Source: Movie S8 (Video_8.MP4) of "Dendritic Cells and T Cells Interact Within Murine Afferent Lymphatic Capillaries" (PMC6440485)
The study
The authors use intravital microscopy of the ear skin of living mice to follow dendritic cells (DCs) and T cells in and around lymphatic capillaries during skin inflammation.

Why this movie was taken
It follows T cells at lymphatic capillaries in a model with the mouse's own DCs. Prox1-Orange × CD11c-YFP mice received CD4+ T cells from hCD2-DsRed × OTII mice (specific for an ovalbumin peptide), were immunized with ovalbumin, and were challenged with ovalbumin in the ear 4–7 days later to cause delayed-type hypersensitivity; imaging was about two days after challenge. Labels: DCs yellow (YFP), T cells pink (DsRed), lymphatics red (Prox1-Orange). An arrow labels one T cell in the first frame. Images are 3D reconstructions of z-stacks, one every 30 s, played at 10 frames/s (300×). The file holds more than one clip in sequence, so the printed clock (h:mm:ss) should restart. Scale bar 30 µm.

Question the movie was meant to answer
How do T cells move and change shape over time relative to the lymphatic capillaries, the surrounding tissue and nearby DCs?

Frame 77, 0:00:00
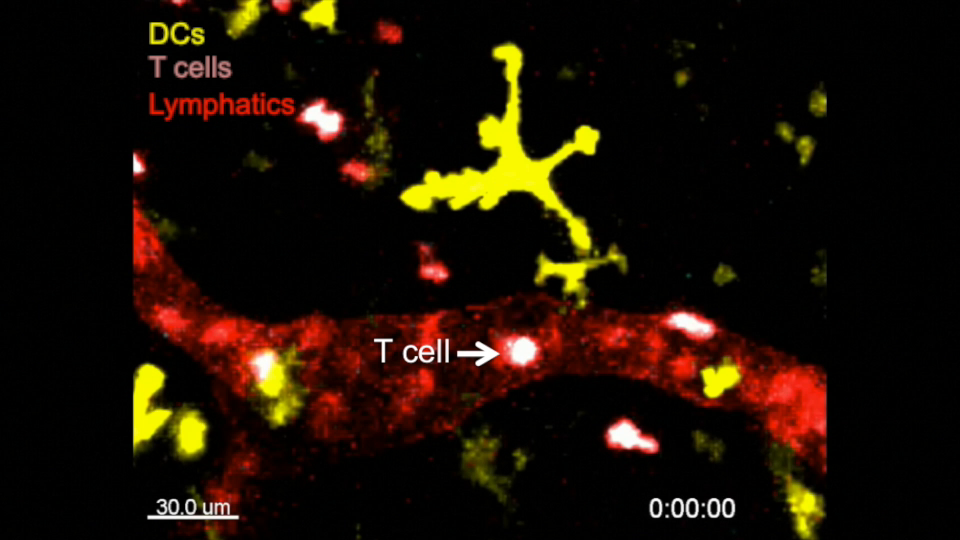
T cells and DCs share the inflamed ear dermis with a lymphatic capillary, part of the network through which both can leave skin for the draining lymph node. Its endothelium, reported by Prox1-Orange, runs across the field without a visible blind end. In other work, capillary endothelial cells overlap as flaps between button-like junctions, which let leukocytes squeeze in [PMC8161367], with CCL21 from the endothelium guiding CCR7-bearing cells. Two days after ovalbumin challenge, transferred OTII CD4+ T cells have already reached the skin, where CD11c-YFP DCs could present their peptide and hold them, or they could exit. The movie tests which behaviours they adopt inside, at and outside the vessel.

T cells now occupy all these settings: the arrowed cell is compact and round within the vessel outline, another lies elongated along the vessel margin, and others are stretched or irregular in the interstitium, shapes suggesting crawling. One T cell overlaps a DC at the vessel, possibly a contact. A large DC spreads several thick, blunt-tipped processes through the tissue, one pointing toward the capillary, with a smaller branched DC body or fragment between them; rounder DCs overlap the vessel. Because this is a projected volume, overlap alone cannot prove that a cell is in the lumen, and one frame shows no motion.

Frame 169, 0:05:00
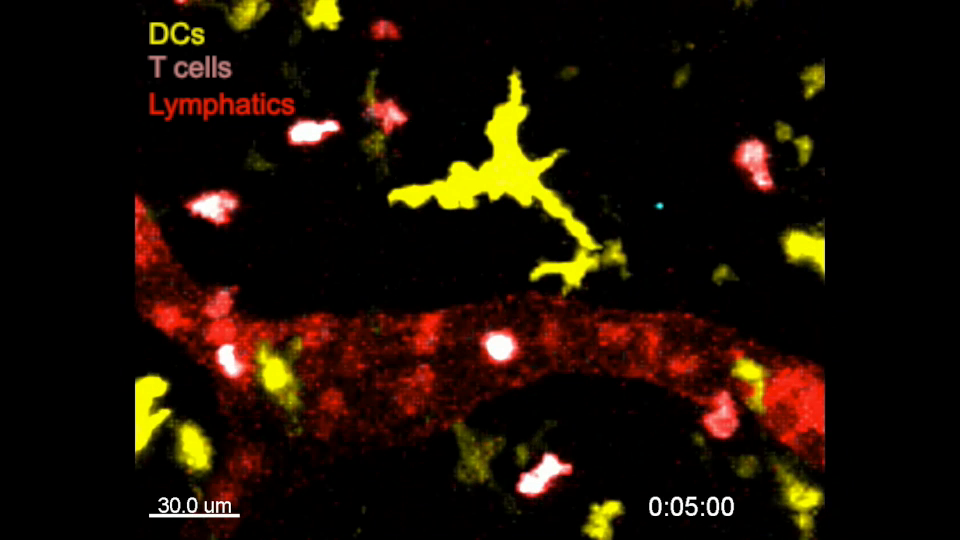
The T cells outside the vessel are patrolling by fast amoeboid crawling, while the arrowed cell barely travels. If I have linked positions correctly, the interstitial T cell beneath the capillary covers about 30 µm in five minutes (roughly 6 µm/min), bending and branching before stretching out again, as expected if actomyosin remodelling drives its protrusion and squeezing. The arrowed cell stays round and shifts back and forth, netting only about 7 µm. That suggests weak polarization, or little traction and slow lymph flow if it is luminal.

The T cell overlapping the DC at the vessel's branched end appears to have moved off, which argues against a stable contact. Near the opposite end, a T cell meets a DC at the margin, then bulges outside with a narrow tip toward the wall. It could be crossing or just crawling along the wall; direction and identity are uncertain.

The large DC stays anchored but shortens two processes and loses their blunt ends, while another reaches the smaller DC profile. The DC within the vessel outline elongates and shifts about 10 µm.

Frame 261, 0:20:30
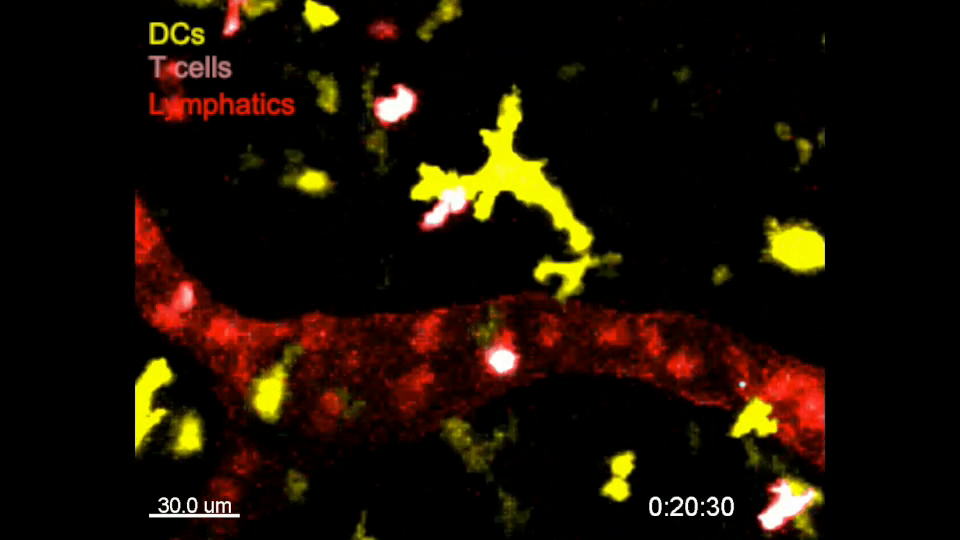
The interstitial T cells are sampling DCs in passing: they crawl fast between them and slow where they meet one. One T cell overlaps a compact DC around 0:12:00, then leaves as a stretched, narrow-waisted cell. If my links are right, it covers about 75 µm in the five minutes to 0:17:30 (roughly 15 µm/min), then only about 15 µm in the next three, ending against the large DC's process. That slowing fits adhesion and perhaps TCR engagement with ovalbumin peptide, but overlap in depth remains possible and the contact is new.

The arrowed T cell stays round and roams about 28 µm back and forth along the capillary, yet ends only about 4 µm from where it was at 0:05:00. This argues against carriage by steady lymph flow, if it is luminal.

DCs differ too. The compact one migrates at about 4 µm/min, whereas the large one stays anchored, withdrawing its process from the smaller DC profile and then re-extending it, so that contact was not stable. Another DC apparently leaves the vessel margin and returns.

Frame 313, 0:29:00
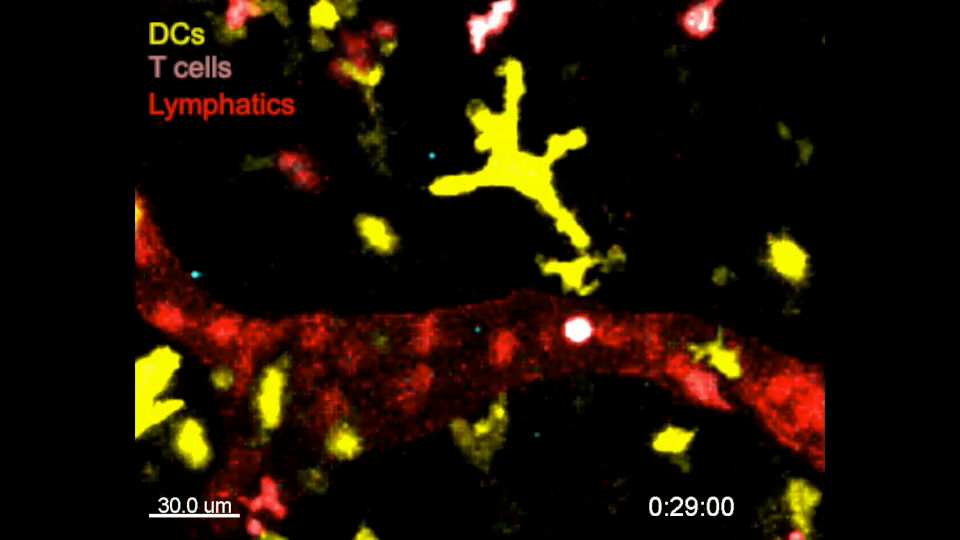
The arrowed T cell has switched from idling to crawling, so its earlier roundness was a pause rather than an inability to move. It drifts toward one wall, elongates by 0:24:30, travels about 30 µm along the capillary by 0:26:30 (roughly 15 µm/min), then slows and rounds up again. Polarizing before the run suggests actomyosin-driven crawling rather than passive carriage.

The T cell on the large DC stays about five minutes. It passes over or under the DC's process, compacts, then by 0:25:30 leaves the body and glides at about 10 µm/min, 4–6 µm from the DC's upper process. This weakens the idea of TCR-driven arrest and favours scanning. Meanwhile the DC body stays put, smoothing one process and growing another on the opposite side.

Another T cell probably exits the capillary: dim beside an endothelial nucleus until 0:20:00, it is pinched into two lobes across the margin at 0:21:30 and free in the tissue, with a trailing tail, by 0:23:00. A vessel-associated DC moves inward from the margin at about 3 µm/min. The T cell beside it at 0:29:00 was outside the opposite side of that margin at 0:28:00 and slid across without a waist, so it may be crawling over the outer surface rather than entering.

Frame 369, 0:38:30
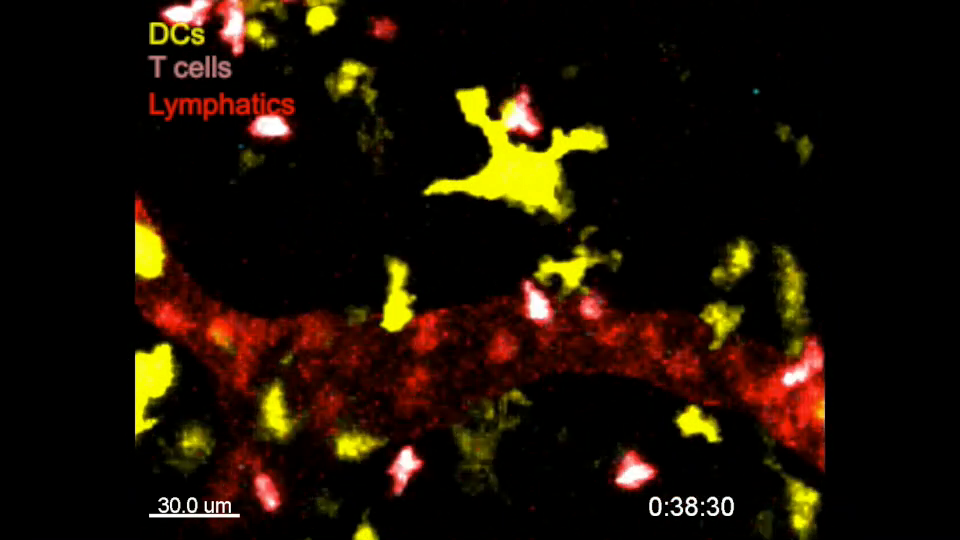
The arrowed T cell now probes the capillary wall. It drifts forward, then back, ending about 12 µm behind its 0:29:00 position and still round at 0:33:30, then elongates against the endothelium near the smaller DC profile. At 0:36:30–0:37:00 it pushes out a small lobe beyond the vessel outline, holding about a fifth of its area, with a waist at the margin. By 0:38:00 the lobe is gone and the cell lies within the outline again; at 0:38:30 a new tip reaches outward. Extending, withdrawing and trying again suggests it is testing a junction, probably outward, though crawling over the surface is possible; crossing is incomplete.

The T cell beside the vessel-associated DC emerges from the far margin by 0:30:00, having swept across the whole vessel outline at roughly 28 µm/min without pinching. It therefore probably passed over or under the capillary, a warning against reading overlap as entry. Near one vessel end, a brighter T cell moves from the interstitium to within the outline, which is open to the same doubt.

A compact interstitial DC hardly moves until 0:35:00, then polarizes and covers about 16 µm in 3.5 minutes, its broad front overlapping the wall and a tail behind. That directed approach fits CCL21 guidance, untested here. The large DC stays anchored while its vessel-directed process retracts, and a T cell reaches its upper processes by 0:38:00.

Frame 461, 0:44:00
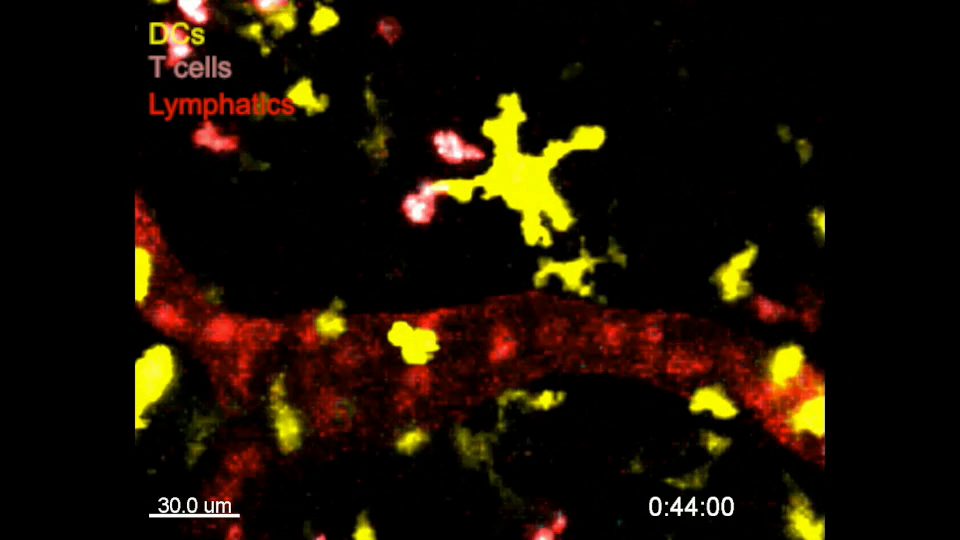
The arrowed T cell has left the capillary for the interstitium, which settles the direction left open earlier. At 0:39:00 it is an hourglass with one lobe on each side of the margin, and the authors mark it as exiting. About half of it is still inside then, an eighth at 0:39:30, and it is clear by 0:40:30. This second push took about two minutes, four from the first probe. The waist suits a tight junctional gap, with actomyosin contraction probably pulling the rear through, though neither is labelled. The vessel already bulged outward here before the cell arrived.

The cell emerges touching the smaller DC profile (0:39:00–0:40:30), then crawls at about 11 µm/min to the large DC, passes over or under its body at 0:42:30–0:43:00, and comes out on the far side by 0:44:00, narrow tip toward the DC. Exit can therefore return a T cell to antigen-presenting tissue. The T cell already at the DC moves from its upper fork onto a side process and is at that tip by 0:44:00, six minutes beside one DC.

A dimmer T cell crosses the whole vessel width (0:38:30–0:41:00) at about 19 µm/min without a waist, so it probably passed above or below. The polarized DC draws in its tail and rounds up within the outline, moving about 2 µm/min, probably having entered.

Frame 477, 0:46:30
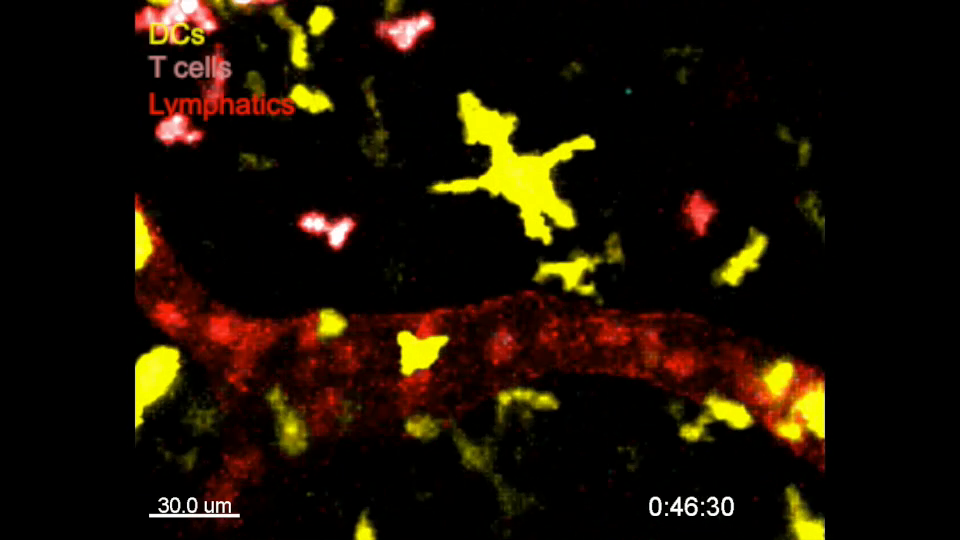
The T cells around the large DC are disengaging, which strengthens the case for scanning. If my links hold, the T cell that exited the capillary was in contact with this DC for only about two minutes. It now crawls off at roughly 24 µm/min, covering about 37 µm by 0:45:30, with a rounded front and a thin rear resembling a uropod. Its pointed end toward the DC at 0:44:00 was therefore probably a trailing tail, and its exit did not lead to lasting capture. The T cell at the process tip separates within 30 seconds, after about six minutes on the same DC, and crawls away more slowly at about 12 µm/min, alternating between compact and narrow-waisted shapes. A third T cell overlaps a compact interstitial DC near the vessel at 0:45:00 and is clear by 0:46:00. Weak or absent antigen display could explain such encounters, but neither peptide nor TCR signalling is reported.

The large DC stays anchored, swinging its upper process sideways and thinning others. The DC within the vessel outline shifts only about 4 µm, becoming angular, so if luminal it is probing locally rather than being carried by flow.

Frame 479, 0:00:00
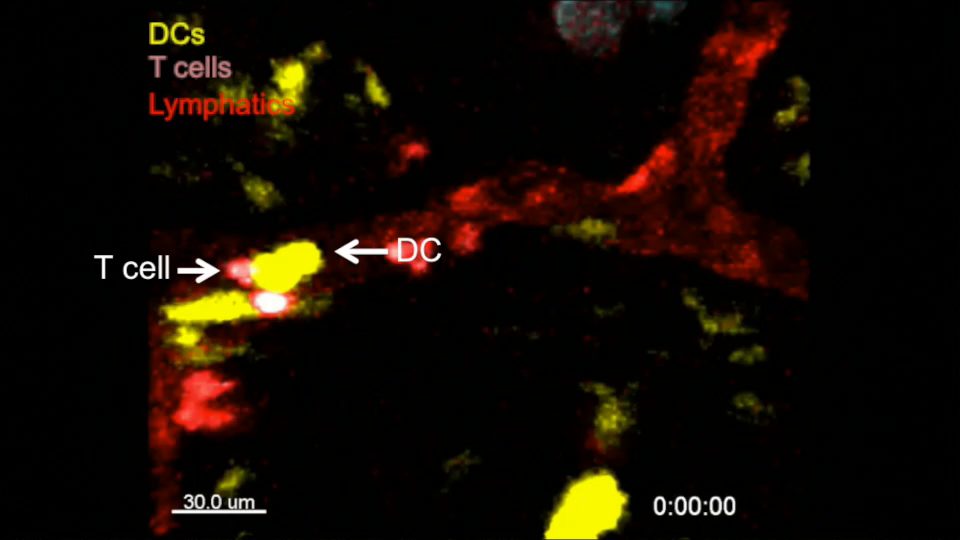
A second clip starts here, with a different, branching capillary, so none of these cells continue from the earlier ones. It moves the question of T cell–DC contact from the interstitium to the vessel itself. The arrowed T cell, small and compact, abuts a rounded, bilobed DC about 25 µm long within the Prox1-Orange outline. A second, brighter T cell sits where that DC meets an elongated DC lying along the vessel, so it could be touching both.

The arrowed DC has no long processes, unlike the anchored interstitial DC of the first clip. This suits a migrating or lumen-confined cell, though a round DC also lies in the tissue well away from the vessel. Such clustering could reflect antigen-dependent adhesion, shared CCL21-guided entry or simple crowding in a narrow tube. The earlier T cells left DCs within minutes, so the duration of this contact will be informative. A single projected frame cannot establish contact or luminal position.

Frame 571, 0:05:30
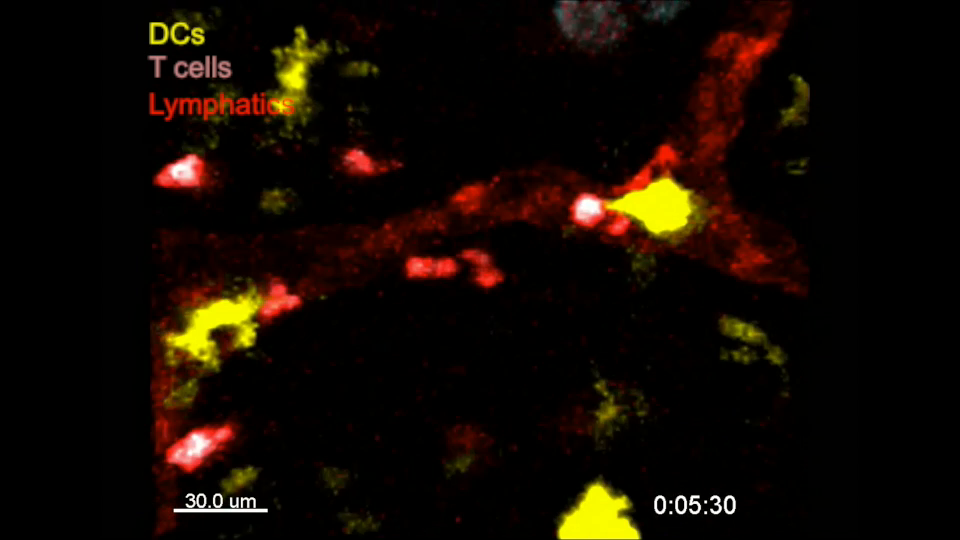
The DC is travelling rapidly along the lymphatic capillary with T cells at its tail, so this association outlasts movement better than the scanning in the first clip. After barely moving for 30 seconds, the DC rounds up, is about 39 µm long by 0:03:00, then becomes broad-fronted with a tail near the branch point. It covers roughly 120 µm, at about 21 and then 28 µm/min on average.

The brighter T cell leaves the elongated DC and trails up to about 10 µm behind until 0:03:30, then stretches and is back at the DC's tail by 0:04:30. The T cell under the DC at 0:03:00 was one lying ahead; the DC overtakes it and leaves it at the margin. The small cell by the tail is therefore probably the arrowed one, carried under or alongside the DC.

The advance is uneven. Between 0:04:30 and 0:05:00 the DC and the brighter T cell jump together by about 35 µm while the overtaken T cell and tissue DCs hardly move. At some 70 µm/min this is far above leukocyte crawling, reported at 4–5 µm/min in resting skin and only slightly faster inside capillaries [PMC8161367]. A brief lymph pulse sweeping both cells could explain it, as could a DC pulling a tethered T cell; flow is not labelled. The elongated DC stays behind and grows branches.

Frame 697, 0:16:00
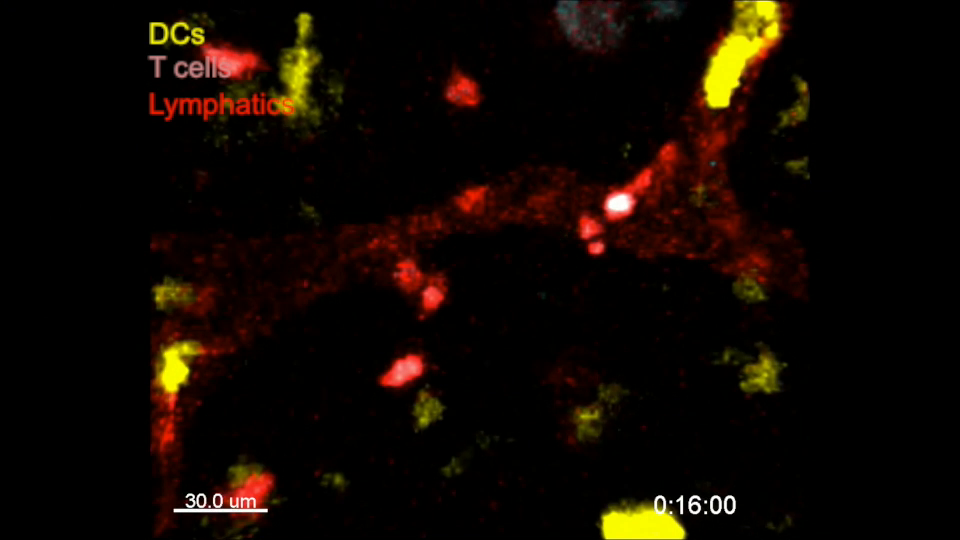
The DC has parted from its T cells at the branch point, but only after a long encounter. The brighter T cell has stayed against it from 0:04:30 until 0:12:00, about 7.5 minutes, longer than any contact in the first clip, so this is more than a passing touch, though not lasting tethering. The DC nearly stalls at the junction (about 2 µm/min until 0:09:00), spreading across the vessel with both T cells pressed to its side. It then lengthens into one branch and speeds up, reaching roughly 10 µm/min by 0:15:30. Its tube-fitting shape and stop-and-go pace favour active crawling inside the lumen over steady flow. A clear gap separates the brighter T cell by 0:12:30; it stays behind, drifting back slightly.

The smaller T cell, probably the originally arrowed one, comes away from the DC at about 0:11:30, moves toward the wall, pushes a small lobe to the margin at 0:15:00, and by 0:16:00 is pinched into two lobes there. The authors mark it as exiting, and the waist resembles the earlier crossing, but it has not finished. Leaving soon after DC contact invites the idea that the contact influenced it; timing alone cannot show that.

The other vessel DC narrows, then withdraws its branches into a compact body, so its branching was temporary.

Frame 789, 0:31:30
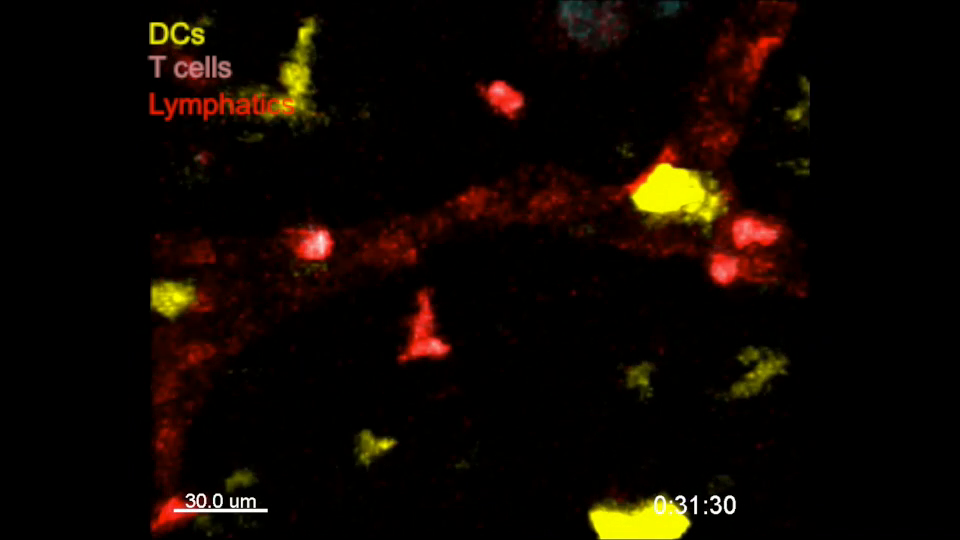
The DC in the lymphatic branch turns around, so steady flow is not driving it, although the earlier burst could still have been a brief pulse. It advances slightly until 0:19:00, spreads across the tube, then comes back at about 6–7 µm/min with its broad end leading. It reaches the branch point by 0:27:30, where it stalls. If this is the same cell (it ran to the edge of view), reversing suggests active crawling. A second, fainter DC body creeps into the junction from the third branch's wall after 0:21:30, at about 3 µm/min, and the returning DC overlaps it from 0:27:30. The brighter T cell drifts across the junction and touches the pair from about 0:27:00 to 0:30:00, then separates.

The pinched T cell completes its exit, but haltingly. Its outer lobe grows until 0:18:30, is pulled back at the margin by 0:19:30, pushes out again at 0:20:30, and the inner lobe is gone by 0:23:30. That is about eight minutes from first pinching, with a final push of about three. Probing before committing resembles the first clip's exit. It then crawls off at roughly 10 µm/min, if linked correctly. Further along, T cells at the margin move within the outline by 0:21:30, possibly entering.

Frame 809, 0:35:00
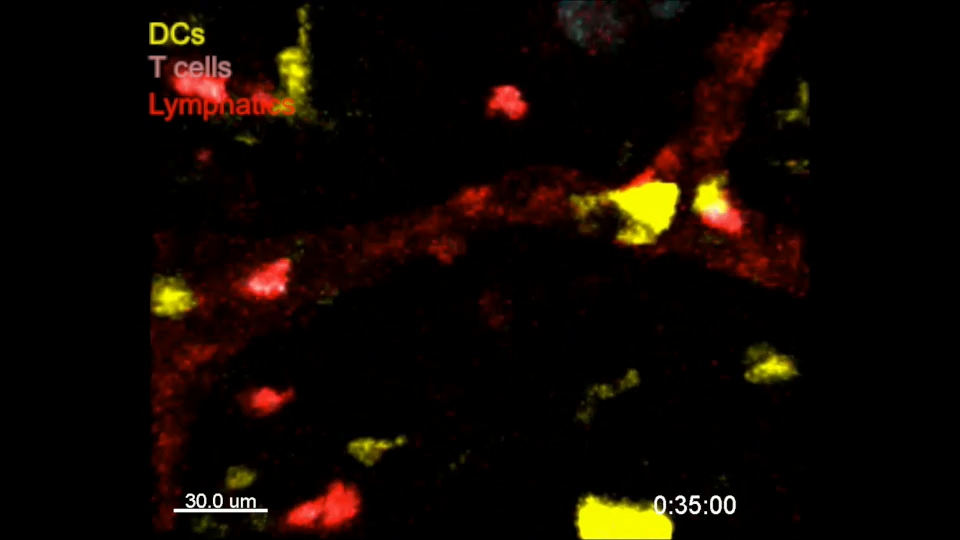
The DC at the branch point resumes migrating into the main lymphatic and parts from the second DC body that had crept into the junction earlier. The larger body first tilts back toward the branch it came from until 0:33:00, then repolarizes and extends a process along the main vessel, its centre shifting about 14 µm in two minutes. The smaller stays at the junction, with a dark gap between them by 0:34:30. Because two bodies approached this site separately, two DCs are more likely than one cell breaking apart. A T cell touches the smaller from about 0:34:00, so T cell–DC encounters here are renewed after gaps.

The tripod-shaped interstitial T cell was two cells that had met: both are separate again at 0:32:30, making its link to the exited cell doubtful. One crawls off at about 17 µm/min with a thin uropod-like tail; the other shortens and fades, probably moving out of the imaged depth.

A luminal-looking T cell pauses, then polarizes and moves about 19 µm away from the junction after 0:33:00, the stop-and-go of active crawling. A T cell in the upper interstitium stays put without a visible DC, so arrest alone need not mean antigen recognition.

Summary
In ovalbumin-challenged skin, lymphatic capillaries drain leukocytes, but here they act as two-way, cell-explored spaces. In clip one, a T cell within the capillary outline idled round until about 0:24, crawled about 30 µm by 0:26:30, pushed a lobe through the margin at 0:36:30–0:37:00, withdrew it by 0:38:00, then crossed and was in the interstitium by 0:40:30. It touched two DCs on the way out and left both within about two minutes. Other interstitial T cells, crawling at roughly 6–15 µm/min, stayed with the large anchored DC for about five to six minutes. A compact DC polarized toward the vessel after 0:35:00 and probably entered.

In clip two, a DC with T cells at its tail travelled about 120 µm to a branch point by 0:05:30, stalled, entered one branch, apparently turned back and reached the junction by 0:27:30, meeting a second DC. A T cell that had accompanied it pinched at the wall from 0:15:30 and was outside by 0:23:30. Actomyosin-driven crawling probably underlies most movement; CCL21 may guide entry. Neither was measured.

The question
The movie answers partly. T cells crawl stop-and-go, rounding when paused and elongating when moving, inside the vessel outline as well as in tissue. Exit is clearest: clip one at 0:37:00–0:40:30 and clip two at 0:15:30–0:23:30, each with a waist at the margin and a probe withdrawn first; another T cell probably exited in clip one at 0:21:00–0:23:00. In clip one, the arrowed cell is within the outline at 0:00:00 and 0:29:00, and out before 0:46:30. T cell entry is only suggested, because at least two T cells swept across the whole outline without pinching, probably above or below the vessel. DC contacts last minutes, the longest about 7.5 (clip two, 0:04:30–0:12:00). Projection overlap, uncertain links and few events prevent proof of luminal position, true contact or frequency.

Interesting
First, both marked exits were hesitant: a lobe went out, came back, and a second push succeeded, in about two and three minutes, or four and eight from the first probe. Junction tightness or nuclear squeezing could set the pace. I am confident of the sequence, not the cause. Labelling VE-cadherin and nuclei, and blocking LFA-1 or myosin II, would test it.

Second, the DC and a T cell jumped together about 35 µm in 30 seconds, yet the DC later reversed at crawling speed. Flow may come in brief pulses while cells otherwise crawl, or the DC may pull the T cell. I am sure of the jump, less of its cause. Tracking lymph tracer with photoconverted DCs would test it.

Third, T cells left DCs within minutes despite ovalbumin challenge, and one exited soon after a long DC contact. Antigen display may be low by day two, or contacts may steer exit. I am fairly sure of durations, unsure why. A calcium or Nur77 reporter, fresh peptide and MHC-II blockade would test it.

